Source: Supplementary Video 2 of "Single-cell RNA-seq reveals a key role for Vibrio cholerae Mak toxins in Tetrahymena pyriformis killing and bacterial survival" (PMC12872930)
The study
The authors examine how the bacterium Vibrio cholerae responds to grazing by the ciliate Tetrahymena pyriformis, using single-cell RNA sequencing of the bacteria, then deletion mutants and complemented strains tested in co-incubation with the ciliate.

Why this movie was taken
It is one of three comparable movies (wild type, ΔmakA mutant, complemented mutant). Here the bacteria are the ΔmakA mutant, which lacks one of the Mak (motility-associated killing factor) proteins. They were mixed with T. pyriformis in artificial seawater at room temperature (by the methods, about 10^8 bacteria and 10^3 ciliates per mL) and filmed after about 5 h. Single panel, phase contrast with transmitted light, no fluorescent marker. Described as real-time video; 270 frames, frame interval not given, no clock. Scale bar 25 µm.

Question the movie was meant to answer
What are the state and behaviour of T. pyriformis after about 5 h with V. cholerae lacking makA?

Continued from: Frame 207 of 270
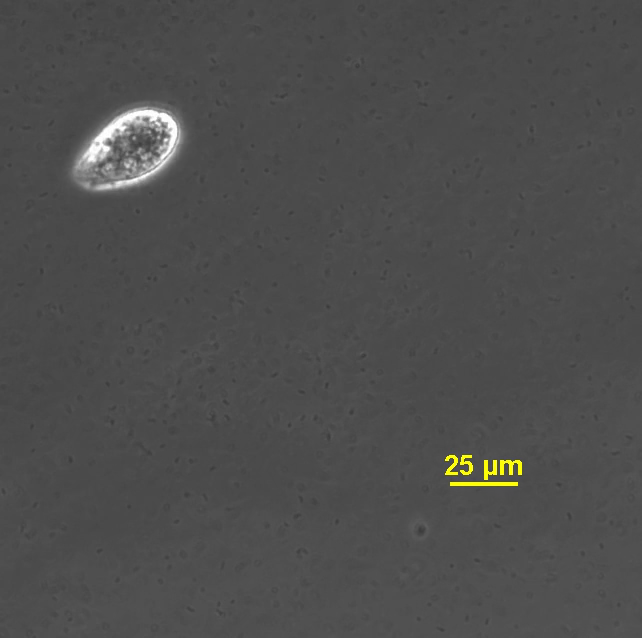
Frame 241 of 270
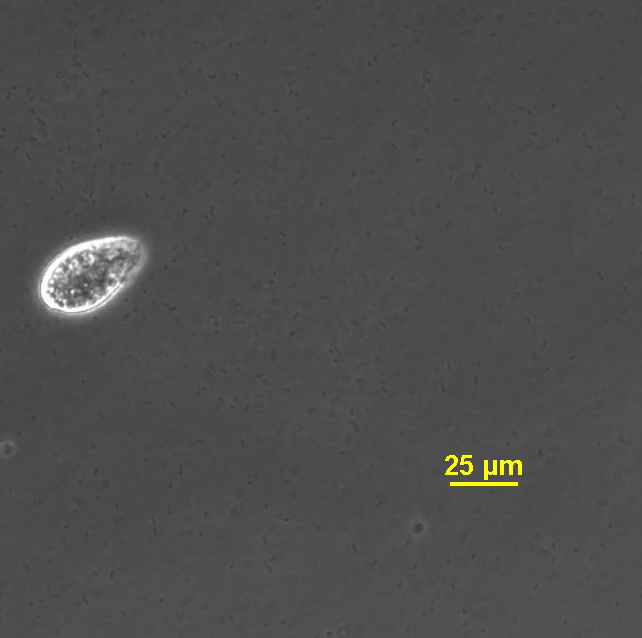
The remaining Tetrahymena tightens its circling into a near-pivot, so its cilia now turn the body more than they drive it forward. Its front swings through about 175°, oral side still outward, for roughly one and a quarter turns since frame 128. Rotation is moderate at first, almost pauses around frames 218–224, then accelerates to about 12° per frame at the end. Meanwhile forward travel falls from 2–3 µm per frame to almost nothing around frames 227–232, then holds near 1. The rods and specks in the medium barely drift, so the slowing belongs to the cell.

The rear swings outward as the front comes around, without a clear retreat. This fits increasingly unequal thrust from opposite flanks; a mild, calcium-driven avoiding reaction remains possible. The earlier recovery of speed argues against simple exhaustion, but whether this slowing is lasting is unknown.

The probable oral notch grows faint by the end, suggesting a slight tilt. The cell stays smooth, about 42 µm long and unswollen. With the second cell absent, its flank body remains unexplained, and Vibrio uptake is unresolved.

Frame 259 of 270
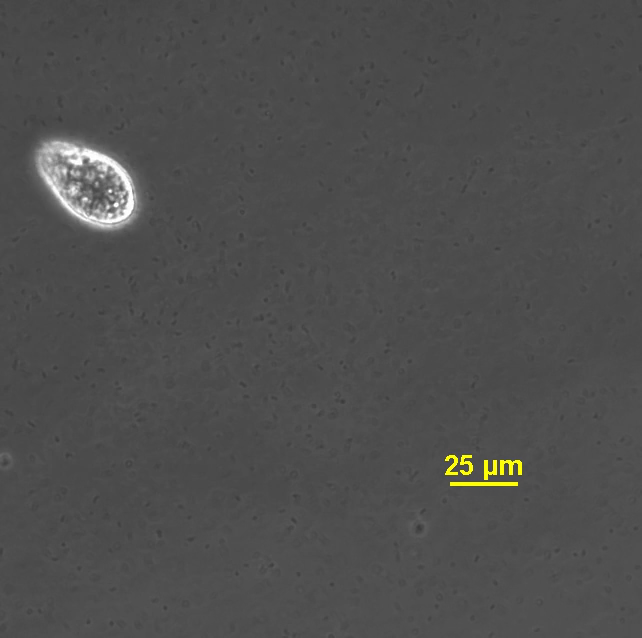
The Tetrahymena recovers forward thrust while its cilia keep turning it the same way, so the near-pivot was a brief phase and not a loss of propulsion. Its front swings through about another 110°, making roughly one and a half turns since frame 128. It rotates quickly until frame 247, nearly holds its heading for about six frames, then turns again at 7–8° per frame. It meanwhile advances mostly at 2–3 µm per frame, up from about 1, without backing up. That weakens the case for an avoiding reaction and fits lopsided ciliary thrust whose imbalance rises and falls.

The probable oral notch, faint at frame 241, becomes distinct as the turning pauses and stays on the outer flank. A slight roll or tilt, not a full rotation, best explains this, so circling probably still reflects little rolling.

The cell stays about 42 µm long, smooth and unswollen. Small round bodies crowd its rear half; some are probably food vacuoles, but whether they contain Vibrio remains unresolved.

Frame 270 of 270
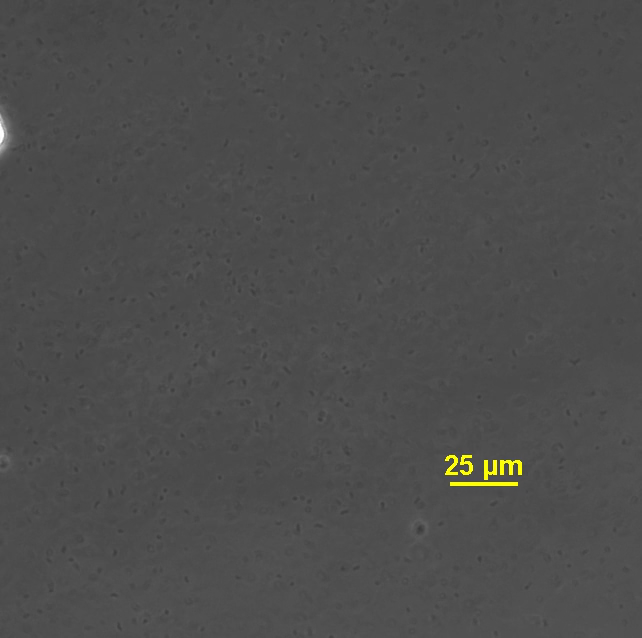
The Tetrahymena leaves its circling phase with stronger forward thrust and swims out of view, so neither the circling nor the near-pivot marked a lasting loss of ciliary drive. Its rear advances at about 4–5 µm per frame, up from 2–3. Its axis turns by only about 20–30° more in the same sense, mostly before frame 266, and the last stretch is nearly straight. The cilia are therefore probably pushing more evenly, without backing up. Since frame 1 this cell has turned about 2.4 times, always the same way apart from brief pauses, so a lopsided ciliary drive has shaped its whole path, not only the late circles.

The visible rear stays rounded, smooth and crowded with round bodies, without blebs. Rods remain plentiful, and uptake into those bodies is still unproven.

Overall, both Tetrahymena swam and steered after about 5 h with the mutant, and neither swelled or was paralysed; the second cell's flank body stays unexplained. This fits low toxicity without MakA, but two cells alone cannot establish it; that rests on comparison with ciliates given wild-type and complemented bacteria.

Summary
Tetrahymena swims with coordinated, ATP-driven cilia, sweeps bacteria into an oral groove and digests them in food vacuoles. Vibrio can resist; in other work, MakA, secreted with help from the flagellum, forms membrane pores together with MakB and MakE (PMC8617504).

Here two ciliates, after about 5 h with what is probably the ΔmakA strain, swam forward narrow end first. The first advanced at mostly 2–6 µm per frame, pivoted about 80–85° by frame 70, and resumed forward swimming by 77. The second steered independently, turning both ways, and passed within a few micrometres of the first between frames 109 and 119, without visible recoil. The first always turned the same way, about 2.4 turns in all, one and a half of them in a circling phase from about frame 128. It slowed to a near-pivot by 241, then regained thrust and left by 270. The second was last seen leaving between frames 173 and 207.

Neither cell swelled or lost its shape. Rods stayed plentiful, and ingestion was never resolved. Times are frame numbers, since the interval is unknown.

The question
The movie answers for the two Tetrahymena it shows: both are alive, motile and able to steer, with tapered, unswollen bodies full of round compartments. Frames 1–35, 77–94 and 109–139 show this best; frames 241–270 show that the first cell's slowing was temporary. This fits prey of low toxicity.

The companion movies look very different. With wild-type Vibrio two ciliates, and with the complemented mutant one, are rounded up, with a large clear space crowding the cytoplasm to one side. They shift only 20–40 µm over about 275 frames, without swimming. The first cell here travels roughly 900 µm. The contrast supports a role for MakA, but cannot show how it acts or when the damage began. A few cells, perhaps chosen for filming, do not represent a population, and dead or immobile cells elsewhere would be missed. Feeding, digestion and subtler membrane damage are untested, and the strain match is likely but not certain.

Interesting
First, the first cell kept its oral region on the same flank, on the outside of its turns, whenever it was fully visible. The second cell's groove also stayed on one flank in frames 109–134. Free-swimming T. thermophila can complete a helical turn, rolling as it goes, in about 90 µm (PMC8531007), so these cells rocked but did not roll. Sliding on the glass, known in T. pyriformis, where cilia touching the wall nearly stop (PMC6284593), may explain this and leave lopsided thrust to bend the path. I am confident of the missing roll, less so of the cause. High-speed imaging of cilia in deep and shallow chambers, with a no-bacteria control, would test this.

Second, a rounded body about 8 µm wide lay against the second cell's flank around frames 183–196 and slipped rearward. The slip favours debris or egested vacuole contents over a bleb fixed to the cortex, but confidence is low. A membrane dye with fluorescent Vibrio would separate these.

Third, the second cell is slimmer, at times faster, and shows especially distinct round bodies (frames 94, 173). It may differ in feeding history or cell-cycle stage, though focus could explain the bodies' clarity. I am confident only of the shape difference. Fluorescent Vibrio, an acid-vacuole dye and many measured cells could test whether feeding relates to shape and speed.

